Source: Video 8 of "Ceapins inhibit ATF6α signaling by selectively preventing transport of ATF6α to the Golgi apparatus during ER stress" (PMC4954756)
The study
ATF6α is a membrane-bound transcription factor of the endoplasmic reticulum (ER) that takes part in the unfolded protein response. The authors use Ceapins, small pyrazole amides from a cell-based screen for modulators of ATF6α signalling, to study how ATF6α is handled in cultured human cells.

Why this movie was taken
It is part of a compound addition and washout experiment, with a vehicle (DMSO) control and another Ceapin analog filmed separately. Living human U2-OS osteosarcoma cells stably expressing GFP-ATF6α at low level are filmed at 37 °C by spinning disk confocal. The single greyscale panel is GFP fluorescence, reporting where tagged ATF6α is. One frame per minute; the printed clock runs from -3 to 56 min. Time 0 is the frame just before 10 µM Ceapin-A1 is added. About 17 min after addition (the general methods say 15), cells are washed once with PBS and given fresh medium without compound. No ER stressor is stated for this movie. No scale bar is shown.

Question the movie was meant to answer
Does the distribution of GFP-ATF6α change after the compound is added, and does it change after the compound is removed?

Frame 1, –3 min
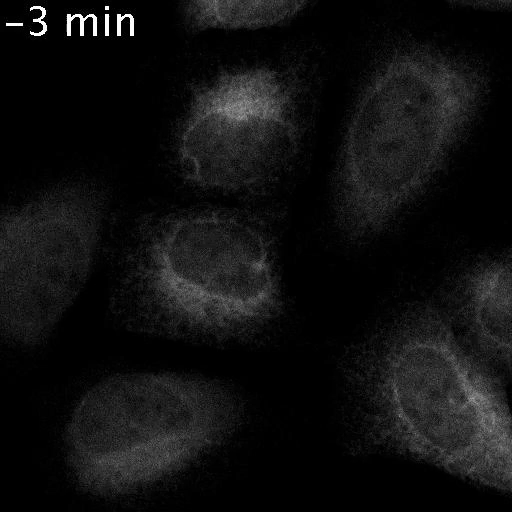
ATF6α is an ER stress sensor that spans the ER membrane once, with its sensing domain in the lumen and a bZIP transcription factor domain facing the cytosol. From other work, unfolded protein in the ER lets ATF6α leave in COPII vesicles for the Golgi, where the proteases S1P and S2P cut it. The freed N-terminal fragment then enters the nucleus and switches on chaperone genes. Because GFP is named at the N-terminus, it should mark both the full-length protein and that fragment. The experiment asks whether Ceapin-A1 redistributes this pool, and whether washout reverses the effect.

Before compound, these U2-OS cells hold ATF6α mostly in the ER: it outlines the nuclear envelope, which is continuous with the ER, and fills a diffuse, finely textured network that is densest around the nucleus and thins toward the periphery. One cell concentrates it in a cap beside the nucleus, probably dense ER, though a Golgi contribution cannot be excluded without a marker. Nuclear interiors are dimmer than the surrounding ER, so there is no sign of strong activation; their faint haze could be a little cleaved fragment, out-of-focus ER or background. Expression varies between cells, and none shows widespread discrete foci, the baseline for later comparison.

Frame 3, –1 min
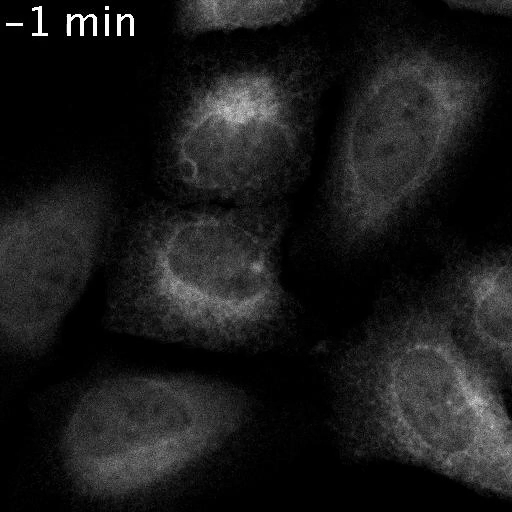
ATF6α stays in the ER of these untreated cells, with no redistribution over the two minutes. It still outlines each nuclear envelope and fills the perinuclear network, and the dense cap beside one nucleus holds its place. All cells brighten together at –1 min by a similar factor, roughly 1.5 to 1.7, nuclei included. That points to a change in illumination or exposure: focus would not lift every cell alike, new GFP could not be made and mature within a minute, and activation should raise nuclear signal relative to the ER.

Three local features belong to the baseline. The nucleus below the capped cell carries one bright spot at its edge in every frame, perhaps a fold of nuclear envelope or a knot of ER membrane. The lower right cell has a dense patch pressed against one side of its nucleus, about twice as bright as its other cytoplasm, probably packed ER or Golgi, and a faint speck just inside the nuclear outline nearby. In the capped cell, the envelope curves into a small loop that now looks more nearly closed, probably an indentation or a small bleb seen in section. All precede compound, so a lone focus at any of these places later would not by itself indicate a Ceapin response.

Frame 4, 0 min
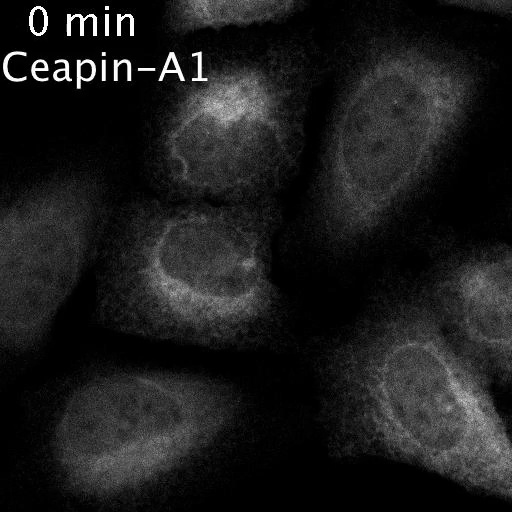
ATF6α is still in its resting ER distribution. Although the compound label has appeared, time 0 is defined as the frame just before addition, so this is the last baseline frame. The protein continues to line the nuclear envelopes and fill the perinuclear ER. The dense cap, the lone spot at the neighbouring nucleus and the dense patch beside the lower right nucleus all persist, and no cell has gained widespread foci or a nucleus brighter than its ER.

In the capped cell, the envelope's near-closed loop now reads as an open notch. All the cells have shifted together and dark patches, probably nucleoli, stand out more clearly in the upper right nucleus, so a slightly different optical plane through an indented envelope is likelier than remodelling within a minute. Faint specks lie within the upper right and lower right nuclear outlines, perhaps envelope folds cut in section; they were already there at –3 min.

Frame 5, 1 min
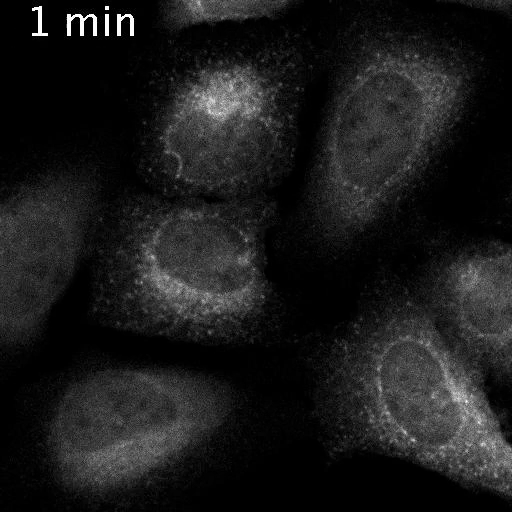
ATF6α begins gathering into small foci within a minute of Ceapin-A1 addition. Fine puncta now dot the perinuclear ER and thin periphery of the capped cell, its neighbour below and the lower right cell, and more faintly the upper right cell. Stretches of nuclear envelope that were smooth look beaded, although the capped cell's notch stays a continuous line. A diffuse ER pool remains, so recruitment is partial.

This speed points to clustering of existing ATF6α, since new GFP could not mature so fast. The foci are scattered and nuclei have not brightened, giving no sign of Golgi delivery or cleavage. Later work found that Ceapins tether ATF6α to the peroxisomal protein ABCD3, which would fit capture at many sites, but without markers this movie cannot exclude ER exit sites or vesicles. Sharper focus might exaggerate the graininess. The two dimmer left-hand cells remain mostly smooth, perhaps because they lie out of focus.

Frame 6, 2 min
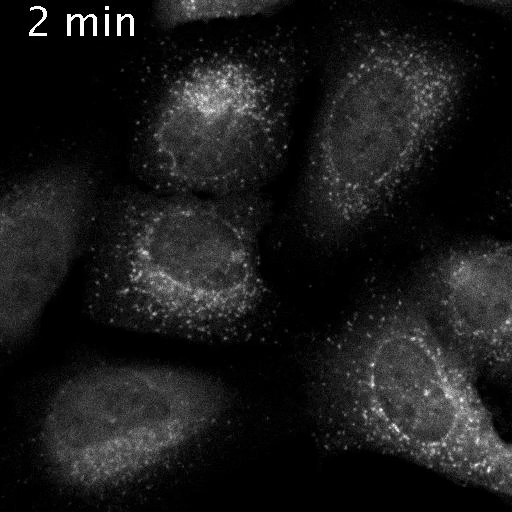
ATF6α is condensing further, with more of the diffuse ER pool now drawn into discrete foci. Puncta are brighter and better separated, while the haze between them has thinned slightly, by just under a tenth in the upper right cell, which was mostly smooth a minute ago. Each main cell's total signal hardly changes. The dense cap is resolving into many small foci instead of one compact body, which favours packed ER over Golgi. Loss of haze as spots brighten at constant total fits existing protein diffusing in the ER membrane and being captured at nearby sites, and makes sharper focus alone an unlikely cause.

The nuclear envelope takes part too: it is strongly beaded in the lower right cell, while the capped cell's notch is still a thin line, so capture is incomplete. The bright spot inside the lower right nuclear outline lies where a faint speck sat before compound, so it is probably a fold of envelope whose ATF6α has now clustered. The lower left cell is now turning granular, so it responds too, later or less clearly because of focus. Nuclei have not brightened, so there is still no sign of cleavage.

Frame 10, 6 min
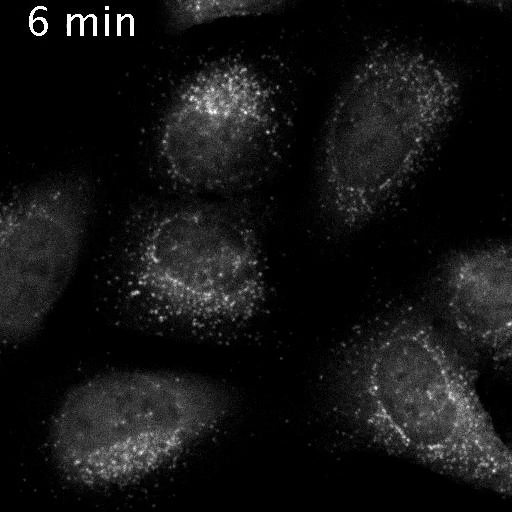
ATF6α is now clustered in every cell in view, so the Ceapin-A1 response is population-wide within about six minutes. The far left cell shows its first few puncta by 2 to 3 min, more of them coming into view later, and the lower left cell, only granular at 2 min, progressively resolves its perinuclear ER pool into bright foci. Their apparent lag may partly reflect focus.

In the capped cell, foci grow brighter and better separated through about 5 min, then change little, suggesting that fast initial capture gives way to slower consolidation. Substantial haze remains between foci, so the plateau may mean either that mobile ATF6α has run low or that capture sites are filling. The capped cell's envelope notch has lost its smooth line and become beaded. The lower right cell still shows a nearly continuous bright stretch of envelope, so some ATF6α probably remains there.

The capped cell, its neighbour below and both right-hand cells dim at their margins at 6 min, while the two left-hand cells hold their brightness and new specks appear over some nuclei. This fits a shifted optical plane grazing the envelope. Foci remain dispersed and nuclei have not brightened, so there is still no sign of Golgi delivery or cleavage.

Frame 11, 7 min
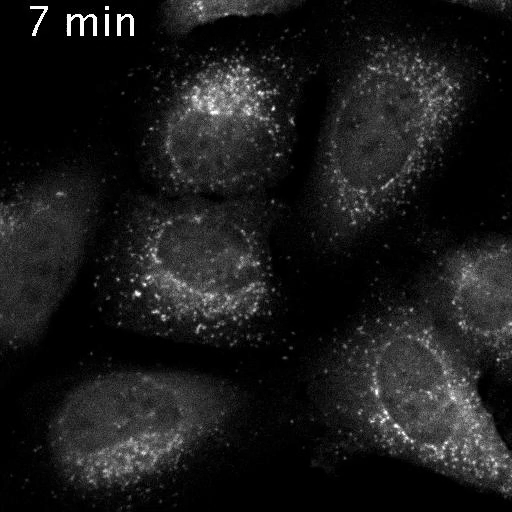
ATF6α stays clustered with little net change, consistent with the slower phase that followed the fast initial capture. The four cells that dimmed at 6 min, the upper pair, the cell below the capped one and the lower right cell, regain brightness and their foci sharpen again, so the dimming was mostly a passing focus change, not loss of protein. The nuclear envelopes now appear as clearer rings, and dark patches, probably nucleoli, return in the upper right nucleus.

In the cell below the capped one, many specks over the nucleus disappear while foci persist around its rim. This supports those specks having been clusters on envelope or ER above or below the nucleus, rather than ATF6α inside it.

The lower right cell's nearly continuous envelope stretch now reads more as a row of foci, perhaps from further capture, though the new plane could also explain it. The upper right cell keeps a short unbroken streak at its nuclear edge, possibly merged foci or a fold of envelope. Foci remain dispersed, and no nucleus brightens relative to its surroundings, so there is still no sign of activation.

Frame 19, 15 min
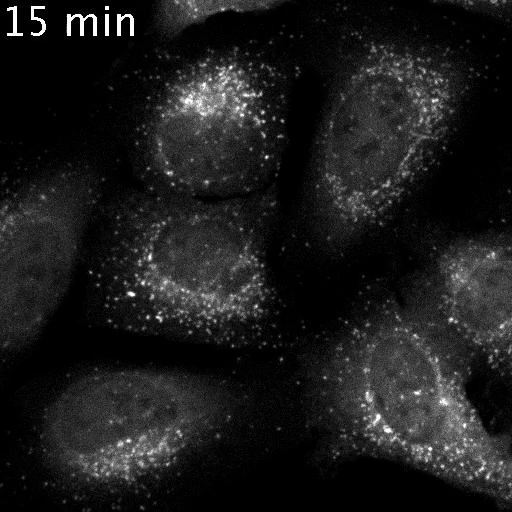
ATF6α stays captured while Ceapin-A1 is present, and its clusters slowly coarsen. In the lower right cell, the row of small foci along the lower nuclear envelope gives way to a few larger, brighter patches, reaching about twice the brightness of nearby cytoplasm. The dense patch on the opposite side of that nucleus, already present before compound, stands out more from about 10 min, so it may have gained clusters but is not itself a Ceapin product. The envelope patches outlast a brief softening of the envelope at 11 min, so focus alone does not explain them. Foci in the lower left cell and the cap also become more distinct. Neighbouring clusters may be merging, or established sites may still be drawing in free ATF6α; one-minute sampling cannot separate these.

The upper right cell shows a thin line at its nuclear edge at 15 min, perhaps an envelope fold newly in section. Foci remain dispersed and nuclei stay dim, so there is still no sign of Golgi delivery or cleavage. This stable clustered state is the reference for washout, due around 17 min.

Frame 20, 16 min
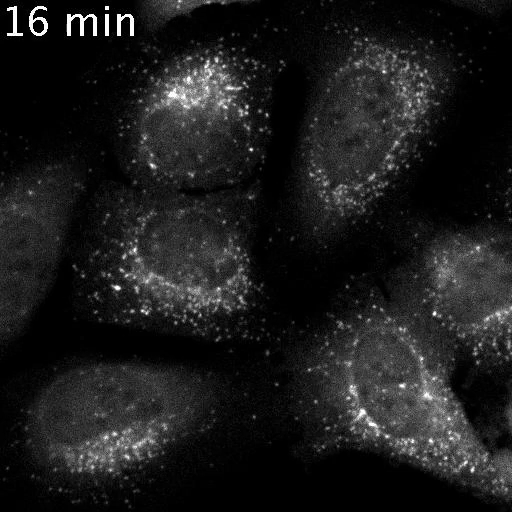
ATF6α remains captured in foci, and its overall distribution does not visibly change in this last minute or so before the scheduled washout. All the cells move together, so this is displacement of the field rather than cell migration, perhaps from handling the dish. Recognisable clusters keep their places relative to each nucleus, including the bright focus in the thin cytoplasm of the cell below the capped one and the large patches at the lower right cell's envelope. Many Ceapin-induced clusters are therefore stable from minute to minute.

Some foci now read as short lines: a bar in the cap, joined patches in the lower right cell, and a more continuous rim along parts of two other nuclei. Neighbouring clusters may be touching, but a shifted plane through the envelope is as likely, and one frame cannot show release back into the ER. The upper right cell's thin line has gone, so it was probably a fold passing through focus. Nuclei stay dim, with no sign of cleavage.

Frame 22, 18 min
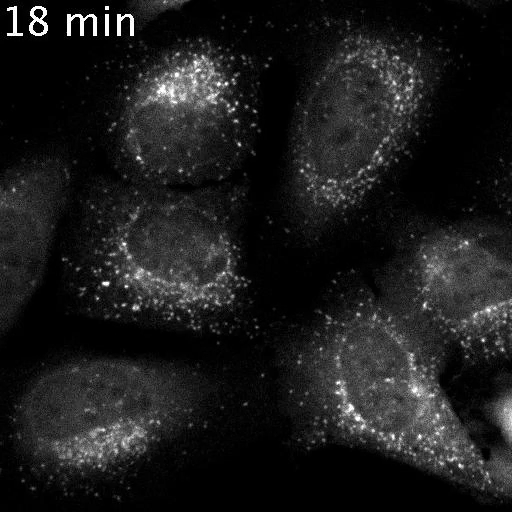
ATF6α remains clustered at 18 min, with no return to the ER network. The number and contrast of foci match those of the preceding minutes. The wash was planned for about 17 min, but no wash label has appeared, so compound may well still be present and the persistence of foci says nothing yet about reversibility.

The lower right cell keeps its large envelope patches and the dense patch on the opposite side of its nucleus, although the joined patches now read as separate foci. The cap's short bar is gone while its foci persist, so both lines at 16 min were probably effects of the optical plane rather than lasting fusion. Foci in the lower left cell persist against some haze. The field is still moving, and a very bright, featureless body beyond the lower right cell is only now coming into view; it is probably a rounded or out-of-focus neighbour, not a new ATF6α response. Nuclei stay dim, giving no sign of cleavage.

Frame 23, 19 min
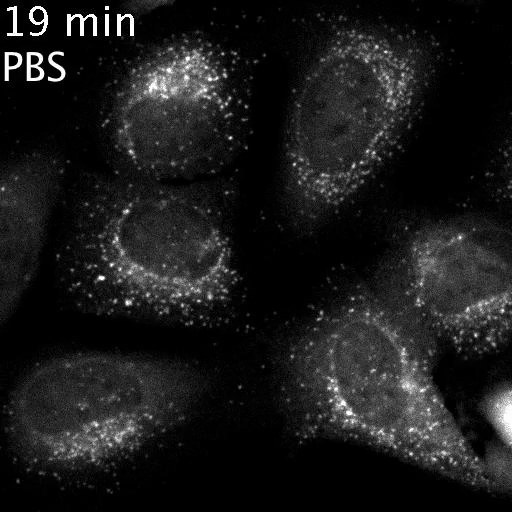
ATF6α is still held in foci as the PBS label appears, marking about the start of compound removal. Foci are as numerous and as contrasted as a minute ago, including the cap's foci, the bright spots in the thin cytoplasm of the cell below it and the lower right cell's envelope patches. Release has therefore not begun to show.

The nuclear envelope does look more continuous around the cell below the cap, and more clearly ringed in both lower cells. Nuclei and cytoplasm all dim a little in this frame while the foci hold. A vehicle-treated movie dims briefly during the same handling step, so exchange of medium for PBS, with less background haze, is a likelier cause than ATF6α returning to free ER membrane; a shifted plane through the envelope could add to it. Rims that keep smoothing while foci fade would favour release. Nuclei stay dim, with no sign of cleavage.

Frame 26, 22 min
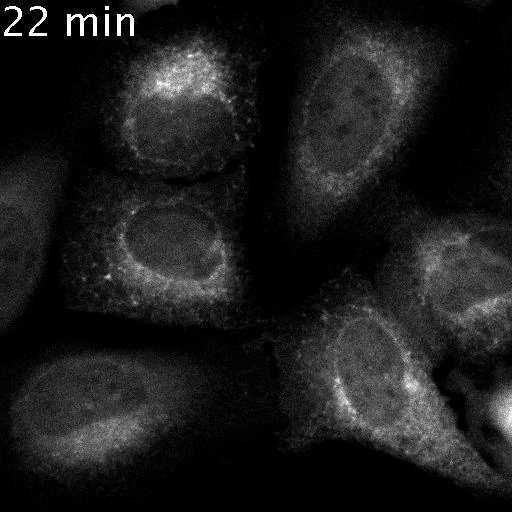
ATF6α is returning to the ER network as Ceapin-A1 is washed out, so its capture is rapidly reversible. Foci thin only modestly by 20 min, when fresh medium is labelled, then fade sharply in the main cells by 21 min, and by 22 min most have gone. Meanwhile the perinuclear haze fills in and the beaded envelopes become smoother rims, most clearly in the cell below the capped one, meeting the test set at 19 min. This argues against slow tether dissociation. As compound leaves the cells, clusters probably come apart and ATF6α spreads by diffusion in the ER membrane; degradation alone would not refill the network.

Softer focus may contribute, especially in the lower left cell, but envelopes elsewhere stay well defined. Release is incomplete: a bright focus in the thin cytoplasm of the cell below the cap and the lower right cell's large envelope patches remain, perhaps denser clusters or folded ER. Nuclei stay dimmer than the surrounding ER, so there is no clear sign that freed ATF6α is being activated.

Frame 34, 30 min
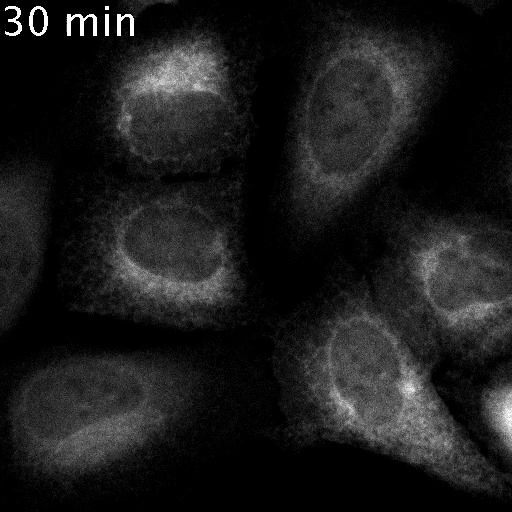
ATF6α completes most of its return to the ER, with release fast at first and then tailing off. The leftover puncta at 22 min mostly fade over the next one to three minutes. The bright focus in the thin cytoplasm of the cell below the capped one has almost gone by 23 min, so it was a slightly slower-dissolving cluster rather than a permanent ER fold. After that the distribution changes little. Nuclear envelopes are again continuous rims, the cap is an even haze, and a small loop resembling the baseline notch shows at the edge of the capped nucleus. Smooth rims in clear outline argue against defocus as the cause.

In the lower right cell, the patches along the lower envelope soften gradually but remain brighter than that stretch was before compound. They may be dense clusters that release more slowly, or ER gathered there. The spot on the opposite side of the nucleus persists, even compact at 29 to 30 min, but it lies where a dense patch sat before compound and is now about as bright relative to the cytoplasm. It is therefore probably pre-existing packed ER or Golgi rather than a residual cluster. Nuclei remain dimmer than the surrounding ER, so the freed ATF6α shows no sign of being activated.

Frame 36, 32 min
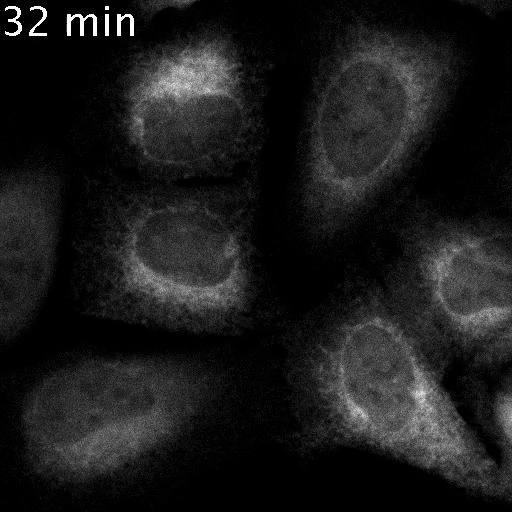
ATF6α stays spread through the ER, with no broad redistribution over these two minutes. The envelopes remain continuous rims, the cap remains a fine haze, and foci do not re-form about 12 minutes after fresh medium. The recovered state therefore looks stable, as expected if keeping ATF6α clustered requires Ceapin-A1 to be present.

The main local change is in the lower right cell, where the persistent spot beside the nucleus becomes dimmer and less compact by 32 min. This site was already dense before compound and the field shifts in the same frame, so a different plane through packed ER or Golgi is the simplest reading. The envelope patch on the opposite side of that nucleus persists. The loop at the capped nucleus reads more as a short bright stretch, again probably the plane of section. Nuclei do not brighten relative to the ER, so there is still no sign of activation.

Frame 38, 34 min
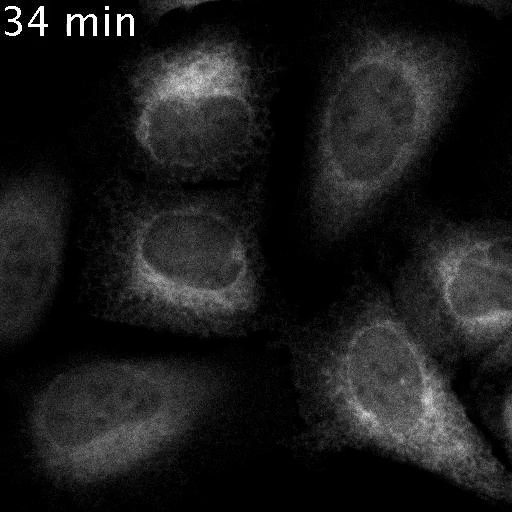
ATF6α remains in the ER about 14 minutes after fresh medium, with no broad redistribution and no new wave of foci. Its network even looks lacier in the thin periphery of the capped cell and its neighbour below, as expected for protein spread along ER tubules and sheets.

The lower right cell keeps its spot beside the nucleus, where dense ER or Golgi lay before compound. The envelope patch on the opposite side becomes somewhat softer and more drawn out along the envelope, perhaps residual ATF6α spreading, though the field shifts again. A small speck within this nuclear outline, faint at 32 min, stands out more by 34 min; a speck lay in much the same place before compound, so a fold of envelope is likelier than new capture.

The capped nucleus shows a clear indentation facing the dense ER while its small side loop remains. These are separate features, so the indentation shows that this envelope is folded but does not settle whether the loop is an infolding or a bleb. Nucleoli show more clearly as dark patches elsewhere, but nuclei do not brighten, so there is still no sign of ATF6α activation.

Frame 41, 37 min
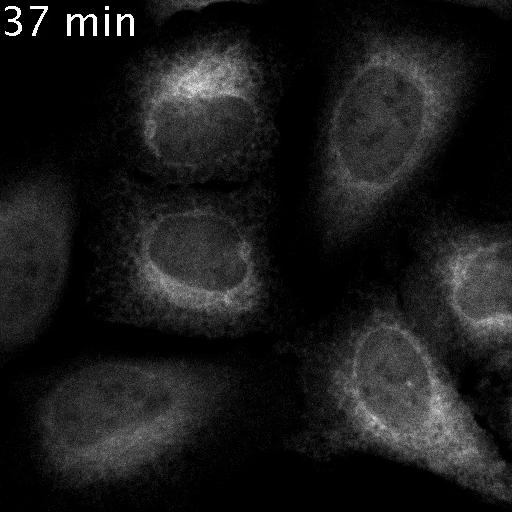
ATF6α remains spread through the ER about 17 minutes after fresh medium, with smooth nuclear envelopes and no new wave of foci. The recovered distribution is therefore holding without compound.

In the lower right cell, the spot beside the nucleus becomes broader and softer by 36 to 37 min, while the envelope patch on the opposite side persists. Because that spot marks ER or Golgi that was dense before compound, its softening probably reflects membrane moving through the optical plane more than late release of clusters. The speck within that nuclear outline keeps its place and is briefly drawn out at 35 min, which fits a narrow envelope infolding better than a mobile cluster.

The indentation of the capped nucleus becomes shallower, while the loop at its side, present since early in recovery, is especially clear at 36 to 37 min. Its neighbour below shows a small edge loop at the side where the lone bright spot sat before compound, which supports that spot having been a fold of envelope. Nuclei remain dimmer than the surrounding ER, so there is still no sign of ATF6α activation.

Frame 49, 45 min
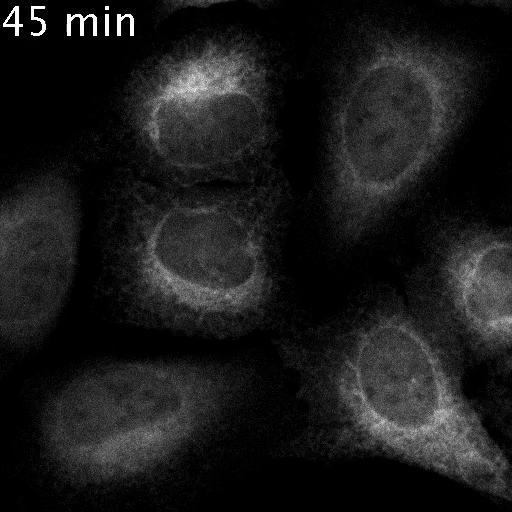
ATF6α keeps its recovered ER distribution about 25 minutes after fresh medium, with no new foci. In the lower right cell, the brighter zones flanking the lower nuclear envelope change shape but do not disappear. The envelope between them sharpens into a continuous rim by 44 to 45 min, and the zones blend more into the surrounding network, yet their brightness relative to nearby cytoplasm hardly changes from 38 to 45 min. This is not a clear late step of cluster release. Dense perinuclear ER, seen in a changing optical plane as the nucleus moves, is a likely source, with some residual ATF6α not excluded. The zone on the opposite side broadens and dims slightly, but ER or Golgi was already dense there before compound.

The speck within that nuclear outline dims and returns in place, and a short line appears just outside the envelope, probably folded ER or envelope. Elsewhere ATF6α lines the envelopes and fills the ER without nuclear brightening, so there is still no sign of activation.

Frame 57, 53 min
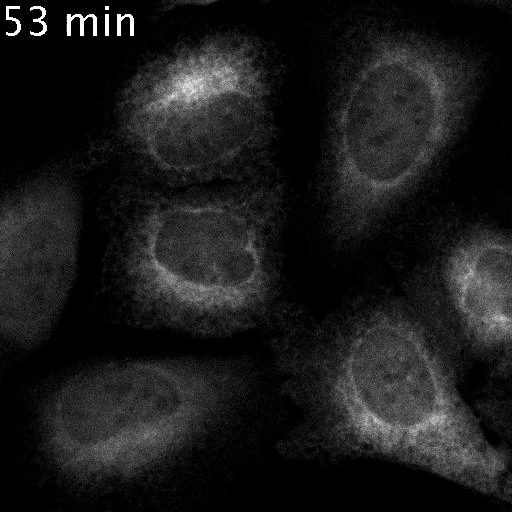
ATF6α keeps its recovered ER distribution about 33 minutes after fresh medium, with no new wave of foci. Release is therefore lasting, and ATF6α clusters do not re-form once Ceapin-A1 is gone.

In the lower right cell, the zones flanking the lower nuclear envelope change only slightly in contrast from frame to frame, and remain at 53 min as broad brighter areas. They probably include dense ER moving through the focal plane, perhaps alongside residual ATF6α. The speck within the nuclear outline holds its place through 52 min and is faint at 53 min, still consistent with an envelope fold.

In the capped cell, dense ER now blurs the facing nuclear edge, while its neighbour below shows a sharper notch at the site of its earlier edge loop, probably folded envelope seen in a different section. Nuclei remain dimmer than perinuclear ER, without the rise expected if freed ATF6α were strongly activated.

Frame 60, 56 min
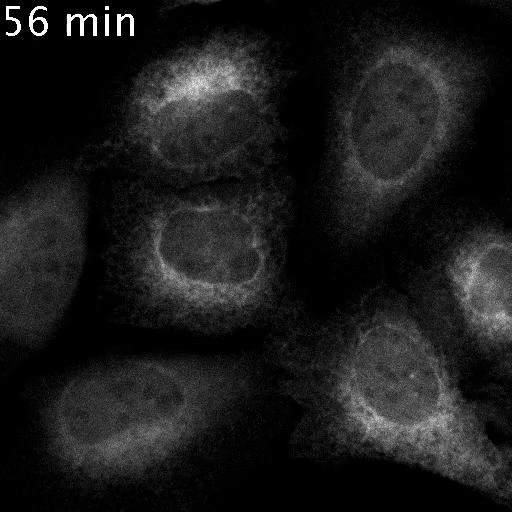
ATF6α ends the movie spread through the ER, about 36 minutes after fresh medium, with no new wave of foci in these last three minutes. It lines the nuclear envelopes and fills the perinuclear network much as it did before compound, so both its capture and its release occurred within one set of living cells.

In the lower right cell, the speck within the nuclear outline returns by 55 min and is sharp at 56 min, while the surrounding ER stays diffuse. A single spot that repeatedly fades and returns in place fits an envelope fold crossing the focal plane better than renewed capture, although a small residual cluster cannot be excluded. The notch in the cell below the capped one persists, also as expected for folded envelope.

Nuclei remain dimmer than perinuclear ER, so release alone has not visibly activated ATF6α. Without an ER stressor, this movie cannot show whether clustering blocks activation, or whether the released protein can again respond to stress.

